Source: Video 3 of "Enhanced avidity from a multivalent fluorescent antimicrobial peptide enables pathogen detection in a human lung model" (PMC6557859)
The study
The authors make fluorescent probes from the peptide ubiquicidin (fragment UBI 29-41) carrying the dye NBD, which is designed to fluoresce more strongly in a hydrophobic environment such as a bacterial membrane. They compare a linear, single-copy form (NBD-UBI) with a three-branched form (NBD-UBIdend) for imaging microbes in lungs.

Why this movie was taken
It belongs to the tests in ventilated ex vivo sheep lungs kept at 37 °C. The printed label reads "NBD-UBI, MSSA": the linear probe in a segment given methicillin-sensitive Staphylococcus aureus. Bacteria were instilled by bronchoscope; more than 1 h later the probe was instilled and the distal alveolar region imaged through a fibre endomicroscope (488 nm excitation). There is one panel and one green channel, with no separate bacterial marker; tissue autofluorescence may also appear in it. In the paper's analysis, bright dots were counted per frame. Scale bar 50 µm. Frame interval and total duration are not stated.

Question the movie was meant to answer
What green signal is seen in a bacteria-instilled lung segment after the linear probe is applied, and does it include signal from bacteria?

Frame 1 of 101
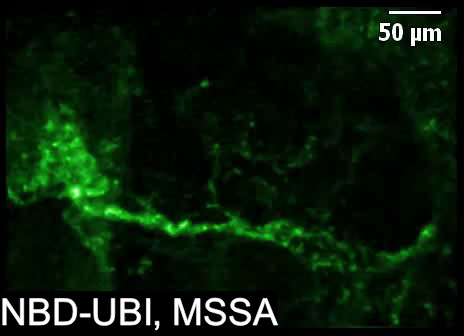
The distal lung is a foam of air-filled alveoli separated by thin septa, whose elastin and collagen fibres let the walls stretch and recoil with each breath. Elastin fluoresces on its own under 488 nm light, so this tissue glows even without a probe. Into this segment the authors instilled S. aureus, cocci about 1 µm across that often grow in clusters, then NBD-UBI. The cationic peptide should be drawn to the anionic bacterial envelope, and its NBD should brighten on entering the hydrophobic membrane. The test is whether one peptide copy per molecule makes bacteria stand out from the lung's own glow as discrete dots.

At this moment tissue structure dominates the signal. A branching fibre bundle, over 300 µm long, runs between dark spaces that are probably alveolar lumens, and it joins a brighter granular patch that may be septal wall seen face-on, a cell or cell debris, or probe-coated material. Fainter strands cross one of the spaces. A few compact spots stand out, one at the junction of patch and bundle and one isolated in a dark space. These could be labelled cocci or clusters, but fibres seen end-on or autofluorescent cell granules would look similar, so this single frame cannot identify bacteria.

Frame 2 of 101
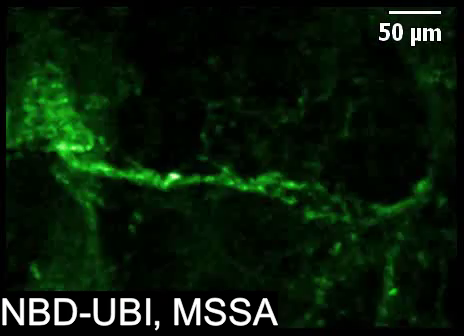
The lung wall slid as a unit past the fibre tip, about 45 µm, with the bundle, its kink and the granular patch keeping nearly the same arrangement. Ventilation or a shift of the fibre against the tissue could do this, and two frames cannot separate them. The preserved pattern fits a connected elastin-collagen scaffold.

The bright spots behave less consistently. The one at the patch-bundle junction moved with the tissue but lost its compact peak and now reads as part of a short bright strand, while the kink farther along brightened. Such quick exchanges probably reflect fibres tilting through the thin optical section rather than new probe binding, which weakens the case for the junction spot being a bacterial cluster. The isolated spot in the airspace is no longer evident where the shift would have carried it; a loosely held coccus could have drifted off, but it may simply have left focus. A fainter pair below the bundle travelled with it, so these are probably attached to tissue, identity still open.

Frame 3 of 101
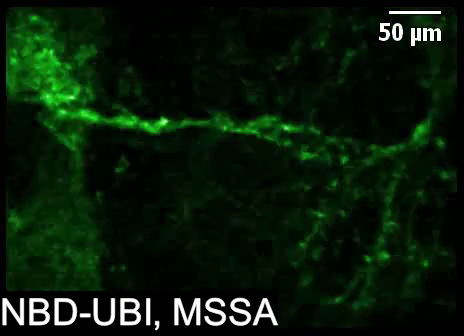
The lung scaffold kept sliding past the fibre tip in largely one piece, another 55 µm or so in nearly the direction across the bundle. The junction end moved slightly farther sideways than the opposite end, so the bundle looks a few percent longer. Septal stretch during a breath could do that, but so could the bundle tilting flatter into the optical section.

The kink's bright peak persisted and travelled with the bundle, which fits either a dense fibre bend or something stuck there. The faint pair below the bundle also moved with it and now resolves into a small ring about 10 µm across, more like a cell outline or fibre loop than single cocci.

The slide brought in a hazy sheet beneath the junction, probably septum seen face-on or a probe-containing fluid film, and more of a strand network studded with compact dots. Those dots could be labelled S. aureus on the wall, but fibre crossings would look the same; since they came with new tissue, they are not evidence of fresh binding.

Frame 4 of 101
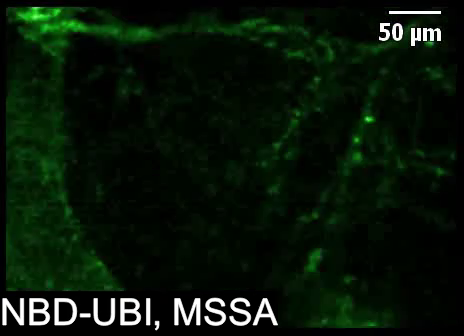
The lung wall makes its largest slide yet, about 90-100 µm in the same direction. The bundle is now dimmer and smoother, and its kink has lost the bright peak. Tissue tilting out of the optical section, or blur from faster motion, would explain this. It also means the kink's persistence can no longer be used as evidence for a bacterial clump there.

The slide exposes a dark space roughly 200 µm wide, probably an alveolar or duct lumen, bounded by the bundle, the hazy sheet and beaded strands. The sheet's smooth, curved border and even glow fit septum seen face-on or a fluid film holding probe. The small ring is no longer recognisable.

The left beaded row travelled with the scaffold, so its dots are probably fixed to wall. On the neighbouring strand, several compact dots about 5 µm across now stand out. They are the best bacterial candidates so far, perhaps adherent S. aureus clusters, but elastin beads or fibre crossings remain plausible without a no-bacteria comparison.

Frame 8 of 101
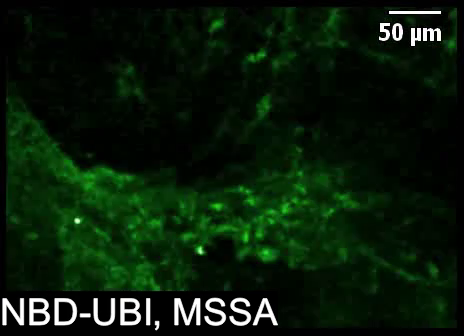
The lung wall keeps sliding past the fibre, but each step is shorter: from about 50 µm per frame down to about 25, roughly 150-160 µm in all. Such slowing fits the end of a breath stroke, or the fibre settling against tissue. A faint patch in the airspace never moved, so it probably sits on the fibre tip.

The slide brings in a thick, fibrillar, granular band continuous with the hazy sheet and bordering the lumen. Its texture favours septal wall or interstitium over the fluid film I suggested earlier.

Two very bright dots, roughly 5-10 µm across, now outshine this tissue: one in the sheet, one at the edge of a dark gap. Both travelled with the wall, so they are probably attached. They are better candidates for NBD-UBI-labelled S. aureus than the strand dots, though autofluorescent cell granules remain possible. One dot brightened within a single frame while another faded over two, more likely depth changes than binding.

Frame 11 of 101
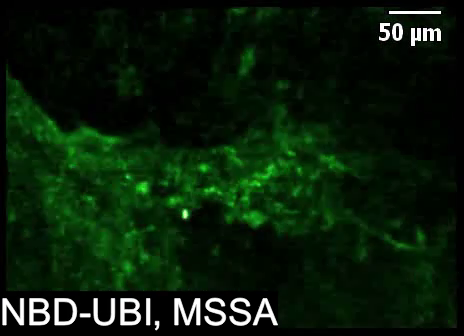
The sliding lung wall is coming to rest: the tissue moved about 19, then 11-13, then 6-8 µm per frame, roughly 40 µm in all. This smooth slowing fits the end of a breath stroke, though the fibre settling against tissue still can't be excluded. The strand across the lumen appears to travel slightly farther than the band, but tissue that slows while the image is scanned line by line gives the same difference, so septal stretch need not be inferred.

The two bright dots now behave differently. The one in the sheet was gone within a frame and has not returned. The one at the dark gap's edge dimmed sharply, partly recovered and is now brilliant again at the same site on the wall, so it remained attached. Recovery argues against probe loss or bleaching. Larger lobes beside it flickered less, so the source is probably small, passing in and out of focus or between fibre cores. An adherent labelled S. aureus clump would fit, as would an autofluorescent granule.

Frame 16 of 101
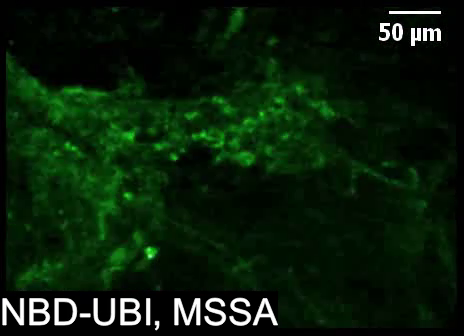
The lung wall had not finished moving: it crept about 5-10 µm per frame, then jumped about 30 µm in the last step, so my reading of it coming to rest was premature. Displacement in that jump rises smoothly across the tissue, from about 15-20 µm at the band's lumen edge to about 35 µm at the deeper tissue. Tissue that speeds up while it is scanned line by line would give exactly such a gradient, so the band's squeezed look is not evidence of septal recoil.

The gap-edge dot went dim, bright for two frames, then dim again, leaving a weak spot at the same wall site. A second dot in the sheet, more than 20 µm from where the earlier sheet dot should now lie, flared and faded within two frames. Both still fit small, anchored sources drifting through focus.

The slide also brings in rounded bodies beside the lumen, 10-20 µm across, one holding two or three bright puncta. They are cell-sized, perhaps alveolar macrophages. Their puncta could be ingested or adherent labelled S. aureus, probe taken up by the cell, or autofluorescent granules. Dots inside cells therefore cannot simply be counted as bacteria.

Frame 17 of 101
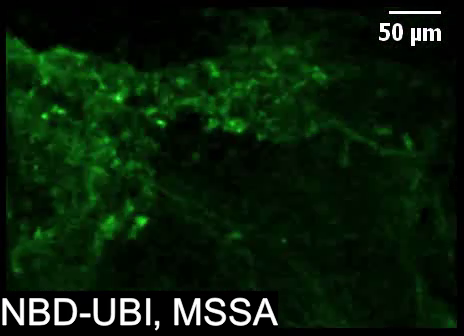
The lung wall slid another 28-38 µm in the same direction. The band's lumen edge moved most, about 37 µm, which continues the 35 µm reached by the last-scanned tissue one frame earlier, and the cell-like bodies moved least, about 28 µm. The two gradients join smoothly, so the wall probably just sped up and then slowed during line-by-line scanning. Its apparent squeeze and relaxation say nothing about septal elasticity.

Dots across the wall traded brightness while keeping their places. A group in the band near the lumen and one at the dark gap's rim sharpened, while one deeper in the tissue faded to a weak spot. One-frame changes in opposite directions argue for refocusing rather than probe binding. The cell-sized body kept its glow, but its separate puncta merged into one patch, so they are too unstable to count as ingested S. aureus. A tiny point in the lumen brightened after moving roughly with the wall; it could be a coccus or small cluster, but also debris.

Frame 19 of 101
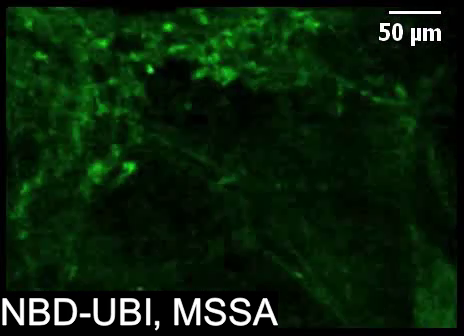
The lung wall keeps sliding the same way at a steady 25-27 µm per frame, about 50 µm in all, and now moves almost as one piece, as a connected scaffold should once its speed is steady. A smooth sheet and a pair of fine strands enter on the lumen's far side, probably face-on septum and elastin-collagen fibres.

The dot at the dark gap's rim is the most consistent candidate yet. It stays compact, about 5 µm, and bright while neighbouring dots fade or spread, so it is firmly attached. An adherent, NBD-UBI-labelled S. aureus coccus or cluster would fit, but so would an autofluorescent granule.

One cell-like body changes from a round head with a tail to a hooked streak, so it may be a folded fibre rather than a macrophage. A faint speck in the lumen keeps pace with the wall, suggesting it too is anchored, while the tiny point noted earlier largely disappears.

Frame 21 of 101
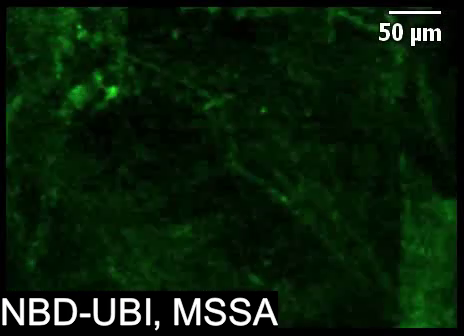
The lung wall speeds up again, sliding about 35 and then 40 µm per frame in the same direction, so the steady pace I described did not last. Over 0.5 mm without reversal weakens the idea of a breath stroke coming to rest; a long stroke or the fibre dragging across the tissue both remain possible.

The slide carries the granular band out of view, and with it the rim dot, which was still bright at its last appearance. Its loss therefore says nothing about detachment or fading.

A compact dot about 5 µm across flares in the dark space beyond the strands, where only a faint speck was before, then dims. It keeps pace with nearby tissue, so it is probably attached to thin, unseen septum rather than floating. An adherent S. aureus cluster labelled by NBD-UBI would fit, but so would an autofluorescent granule moving through focus.

The rounded body beside the hooked one breaks up and then regains its 15-20 µm outline, keeping a macrophage plausible.

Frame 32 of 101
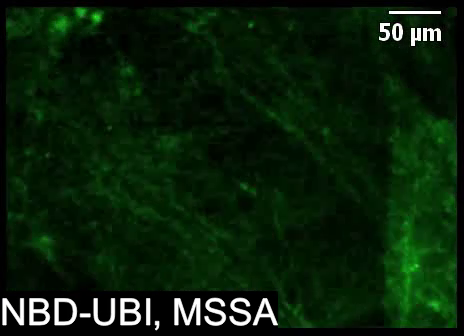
The lung wall brakes almost to a halt. The cell-like bodies moved about 20 µm per frame at first, then 10, 5 and finally only 1-2, roughly 75 µm in all and still without reversal. This slowing again fits the end of a long breath stroke, though a dragging fibre tip catching on tissue would look similar. Tissue farther along travelled perhaps 10 µm more, a mild compression or tilt of the septa.

With motion nearly stopped, flicker is more informative. The compact dot beyond the strands brightened again, vanished, then returned near the same site, strengthening the case for an attached source moving through focus. It remains a candidate labelled S. aureus coccus or cluster. Several other dots showed only briefly, so per-frame counts depend heavily on focus.

The cell-like bodies stayed bright throughout, unlike the dots, as thicker sources would. A granular patch about 20 by 30 µm beside them is not a cell: it stays put while the tissue slides about 75 µm past, so it is the patch on the fibre tip seen earlier, now showing over a dark space. The bright sheet now shows a fibre and attached bright dots, whose elongated shapes suit matrix as well as bacteria.

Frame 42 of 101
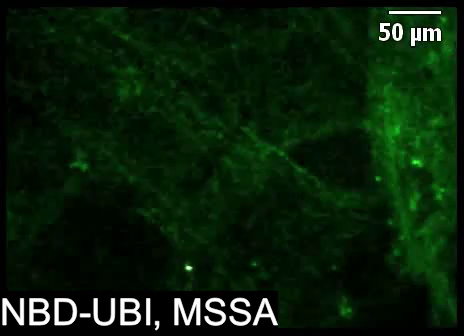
The lung wall paused, creeping only 1-3 µm per frame, then slid again in the same direction and accelerated to about 40-50 µm per frame. A breath stroke ending should be followed by reversal, so the restart favours tissue catching on the fibre tip and letting go, or the operator moving the fibre, and weakens my end-of-stroke reading. In the fast phase the strand network moved nearly 50, then about 40 µm per frame while the sheet lagged at 36 falling to about 28, so they are probably separate septa that shear past each other.

The sheet's elongated spot stayed with it throughout and became compact and brighter, with more dots emerging beside it, one on its edge facing a lumen. That persistence shows attachment, and labelled S. aureus or autofluorescent granules both still fit.

An intense dot, about 5 µm across and about as bright as the gap-rim dot was, now sits near the rim of a newly exposed dark airspace. It came in with the sliding tissue, so its brightness is not evidence of fresh binding, but its contrast makes it a strong bacterial candidate.

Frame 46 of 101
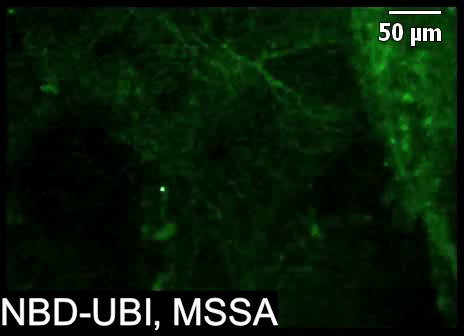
The sliding lung wall is braking again, from roughly 25 µm per frame to about 9, without reversing. A second slow-down in the same direction fits tissue alternately catching and slipping on the fibre tip, though ventilation could contribute. The sheet still lags, travelling about 65 µm while the neighbouring fibre fork moved nearly 90, which supports separate septa shearing past each other. The fork's arms sharpen into a Y, probably elastin-collagen fibres entering focus.

The intense airspace-rim dot vanished for one frame, then returned, and now looks smaller. It stayed about 40 µm from a curved body on the same faint stalk-like strand, so it is attached rather than floating. Such blinking suits a small source crossing focus or fibre cores; a labelled S. aureus cluster or an autofluorescent granule both remain possible. The dot on the sheet's lumen-facing edge also came and went, so my reading of persistence there holds only for the larger sheet spot. The curved body, about 30 µm wide, could be a macrophage or a septal fold.

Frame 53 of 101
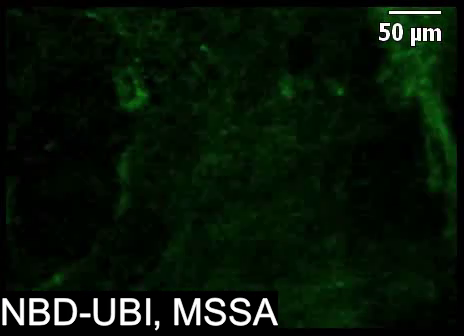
The lung wall nearly stops, slowing from about 15 to 5 µm per frame, then slips onward in the same direction at roughly 17-32 µm per frame. This third slowing without reversal argues further against simple breathing; catch-and-slip fits, as does stepwise movement of the fibre. The sheet now lags only slightly, but the tissue opposite shifts about 25 µm sideways away from it, so septal shear or tilt continues.

The intense dot disappears and returns brilliant more than once, each time about 40 µm from the curved body. At this moment only a faint speck remains near its expected site. A fixed position with such strong blinking supports a tiny attached source at the edge of detection. A labelled S. aureus coccus or cluster fits well, but an autofluorescent granule is not excluded.

The curved body seems to close into a loop, but only because it now passes over the stationary patch on the fibre tip, so its shape has not changed and macrophage or septal fold remains open. The strand beyond it curves around the airspace, probably as alveolar rim. The sheet's dots slid out of view, which says nothing about probe loss.

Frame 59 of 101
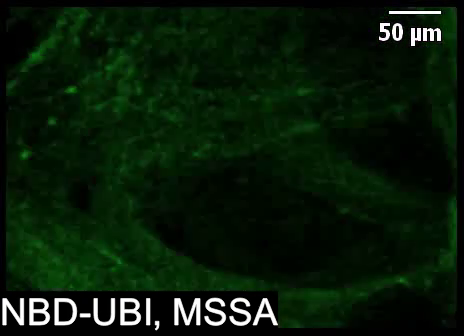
The lung wall keeps slipping past the fibre in the same direction, about 20-45 µm per frame and some 200 µm in all, without stopping. The septa now meet around an oval airspace roughly 240 by 120 µm, probably an alveolus or duct, its rim continuous with broad, finely fibrous sheets.

A neighbouring lumen filled with granular, fibrous signal in the last step, leaving a gap about 20 µm wide. Its bordering strand and sheet stayed about as far apart, so wall entering the optical section is likelier than collapse or probe arriving.

A compact dot flashed for a single frame midway, too brief to identify. The intense dot did not clearly return before its site left view. Three dots, each about 5 µm or slightly larger, now lie on the granular wall, 35-40 µm apart: labelled S. aureus clusters, autofluorescent granules or fibre crossings. They appeared with the wall, so fresh binding is not shown, and the broad tissue glow reduces their contrast.

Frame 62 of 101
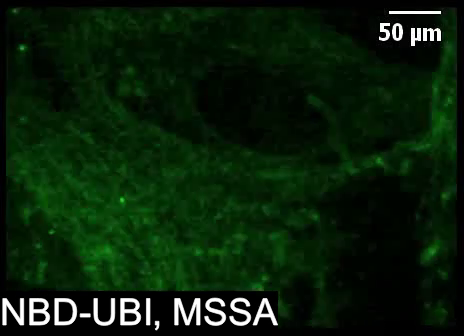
The septa keep slipping the same way but brake again, from about 50 to 40 to 25 µm per frame, without reversal. The oval airspace abruptly gains a hazy shelf inside its rim, leaving a dark opening about 125 by 85 µm that then stays nearly constant. A dark crescent of the old lumen survives beside the rim, so a thin septum or alveolar entrance ring entering the optical section is likelier than the airspace contracting.

A blunt strand about 70 µm long also emerges across the opening and moves with its rim, probably an anchored fibre or septal edge coming into focus.

The three wall dots cannot be followed reliably. A new dot in the granular wall shrinks from a smear to a sharp point about 5 µm wide while keeping pace with the tissue, so it is attached and refocusing. It joins the candidates for labelled S. aureus, though an autofluorescent granule fits equally. Another dot flashed for one frame. The surrounding wall is bright enough to hide weaker bacteria.

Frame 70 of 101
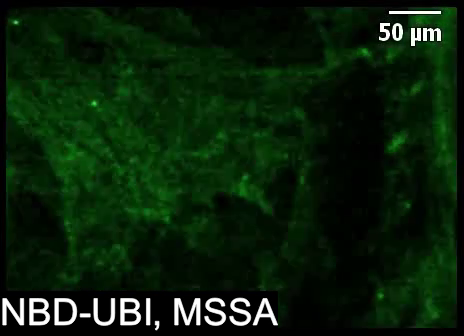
The septa slip on in the same direction, first slowing from about 15 to 4-6 µm per frame and then quickening to about 20, roughly 100 µm in all. Another slow-down and restart without reversal fits catch-and-slip or stepwise fibre movement. The tissue across the long dark gap also drifts sideways, narrowing it by close to 20 µm, from about 90 to 70 µm, so neighbouring septa probably still shear or tilt against each other.

The granular wall's sharp dot disappears, returns brilliant, smears, sharpens, vanishes again and is back now. It broadly keeps pace with the wall, though its distance to the strand junction grows by about 5%, from mild stretch, tilt or scan distortion. Recovery argues against detachment or bleaching and supports a small attached source crossing focus. A labelled S. aureus coccus or cluster remains plausible, as does an autofluorescent granule.

The wall's ragged lower edge opens onto dark airspaces that arrived with the slide, while the oval opening has largely left view. A compact dot, about 5 µm across, appears beyond the gap, its identity also open.

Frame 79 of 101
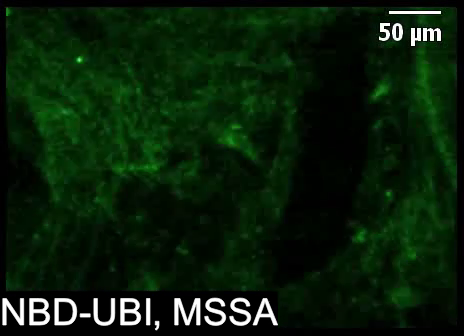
The septa only creep this time, in uneven steps from a standstill to about 12 µm per frame and about 45-60 µm in all, still without reversal. Such stop-and-go suits tissue sticking and slipping on the fibre tip. The septum beyond the long airspace travelled up to 10-15 µm farther than the granular wall, so the two still shear. The gap stays near 67-70 µm wide, so its narrowing has stopped; a curved septal rim now closes its lower end, marking it as a real airspace.

The wall's sharp dot fades for several frames, then returns brilliant at nearly the same wall site. Such recovery again fits a small attached source, either labelled S. aureus or an autofluorescent granule.

The compact dot I noted beyond the gap persists but now reads as a lobed patch about 10-15 µm across on fibrous septum, making a cell or matrix fragment likelier than a lone small cluster. At the wall's edge, haze resolves into a straight strand about 45 µm long, probably an elastin-collagen fibre entering focus; such fibres account for much of the bright signal here.

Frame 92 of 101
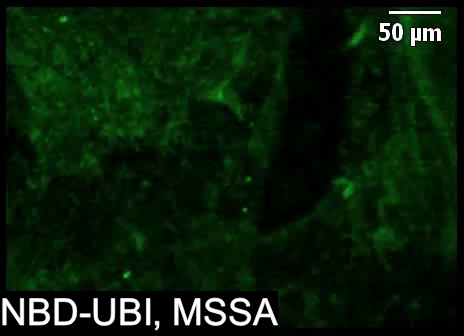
The septa keep creeping the same way without reversing, standing still for some frames and moving up to about 10 µm in others, which extends the slow catch-and-slip phase. The septum beyond the long airspace travelled about 57 µm at its upper part, while the granular wall and the curved rim moved only about 45, so the septa still shear; the gap narrowed to about 60 µm, probably from tilt or shear, so my note that narrowing had stopped was premature.

The wall's sharp dot vanished and returned brilliant twice, and it is now dimmer but still visible, holding its wall site. In the dimmer tissue beside the airspace, two sites about 30 µm apart, each under 5 µm across, blinked mostly in turn, and both are now lit. Another bright, compact dot appeared farther out in the same dim tissue. These small, anchored sources stand out better where matrix glow is weak. Labelled S. aureus cocci or clusters fit, but autofluorescent granules still would too.

At the curved rim, the lobed patch opens into a 15-20 µm hook or ring, more like a macrophage or folded matrix than cocci. The straight strand has left focus.

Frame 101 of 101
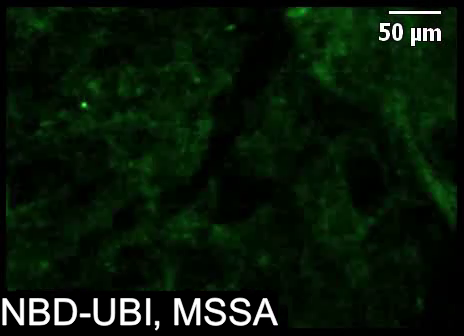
The septa slip again after the near-stop. Steps rise from a few µm to about 30-35 µm per frame, then ease, moving roughly 150-175 µm in the same direction. The septum beyond the airspace travelled about 20-25 µm farther than the near wall, so the two still shear and have drawn closer. The curved rim vanished, returned and vanished again, and the gap now runs on past its site. My note that the rim closes the airspace therefore probably held for only one focal plane. Smaller lumens, 35-50 µm across, enter between hazy septa.

One of the paired airspace-side dots flared twice, dimming between, then smeared and faded, always keeping pace with the wall; its partner disappeared. Another dot in dim tissue travelled about 170 µm with its septum, blurred, and is now sharp, about 4 µm across. Anchored, labelled S. aureus cocci or clusters remain plausible, but so do autofluorescent granules. Throughout, matrix glow dominates the signal; dots exist, but without a probe-only or no-bacteria comparison this movie cannot identify them as bacteria.

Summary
The distal lung is a connected scaffold of thin septa around airspaces. Its elastin and collagen fluoresce at 488 nm (PMC5755507), while NBD-UBI should brighten in the membranes of instilled S. aureus, so matrix and bacteria share one channel. No frame interval is given, so I use frame numbers. In frame 1 a branched fibre bundle dominates. The tissue then slid about 1.7 mm past the fibre tip in one overall direction, slowing to 5-10 µm per frame by frames 9-15, nearly stopping in frames 28-35, slowing briefly near 46-49 and 64-66, and moving in stop-and-go steps from 71 to 93. Without reversal, catch-and-slip on the tip or movement of the fibre by the operator is likelier than breathing. New wall kept replacing old: a granular band (frames 5-20), a face-on sheet (19-53), an oval airspace (about 59-62), and a granular wall beside a long gap (62-101). Compact dots about 4-6 µm across mostly travelled with the wall while blinking in place, which fits small, attached sources crossing focus. No fresh probe binding or bacterial growth was shown.

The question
Mostly tissue glow, and no dot is proven bacterial. The signal is broad fibrous and granular septal glow, probably largely autofluorescence with an unknown share of bound probe, plus a few compact dots: the gap-rim dot (frames 7-20), the airspace-rim dot (42-52), the granular-wall dot (61-92) and small dots in dim tissue (83-101). Companion clips help. Counted the same way, small compact dots average about 2 per frame here, 55 with dye-labelled MSSA, 27 with the branched probe on MSSA, and 4 with the branched probe and no bacteria. The linear probe therefore reveals no more dots than the bacteria-free clip, though display settings may differ, motion blurs dots here, and that control used the other probe. Size and blinking do fit bacteria: the wall and dim-tissue dots are about 4 µm wide, like most dye-labelled MSSA (4-5 µm), which also twinkle, as reported for probe-labelled S. aureus on human lung (PMC5755507). At this resolution a single coccus may look that large. The bacteria-free clip nevertheless contains a brilliant, mostly steady 6-8 µm dot, so brightness alone is not proof. Some bacteria may be labelled; a linear-probe control without bacteria is missing, and tissue glow could hide weak ones, as in frames 59-62.

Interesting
First, most trackable dots stayed with the septa rather than drifting through lumens (frames 8-20, 61-101). If bacterial, they may adhere to epithelium or mucus. I am confident of attachment, unsure of identity. Constitutively fluorescent S. aureus in a second channel, followed by washing, would test both.

Second, cell-sized bodies, one holding bright puncta (frames 16-32), could be alveolar macrophages with ingested bacteria, probe or autofluorescent granules. Confidence is low, since one became a hooked streak and the puncta merged. A macrophage marker, a bacteria-free probe control and confocal sections of the imaged site would separate these.

Third, neighbouring septa moved by different amounts: the sheet lagged the strand network in frames 39-46 by up to 10 µm or so per frame, and the long gap narrowed between frames 62 and 92. This could reflect locally different stiffness or tethering. Differential motion is fairly sure, because the sheet and network were scanned on the same lines, but tilt and fibre pressure compete as causes. Imaging with ventilation paused and the fibre held fixed, then advanced in known steps, would test it.

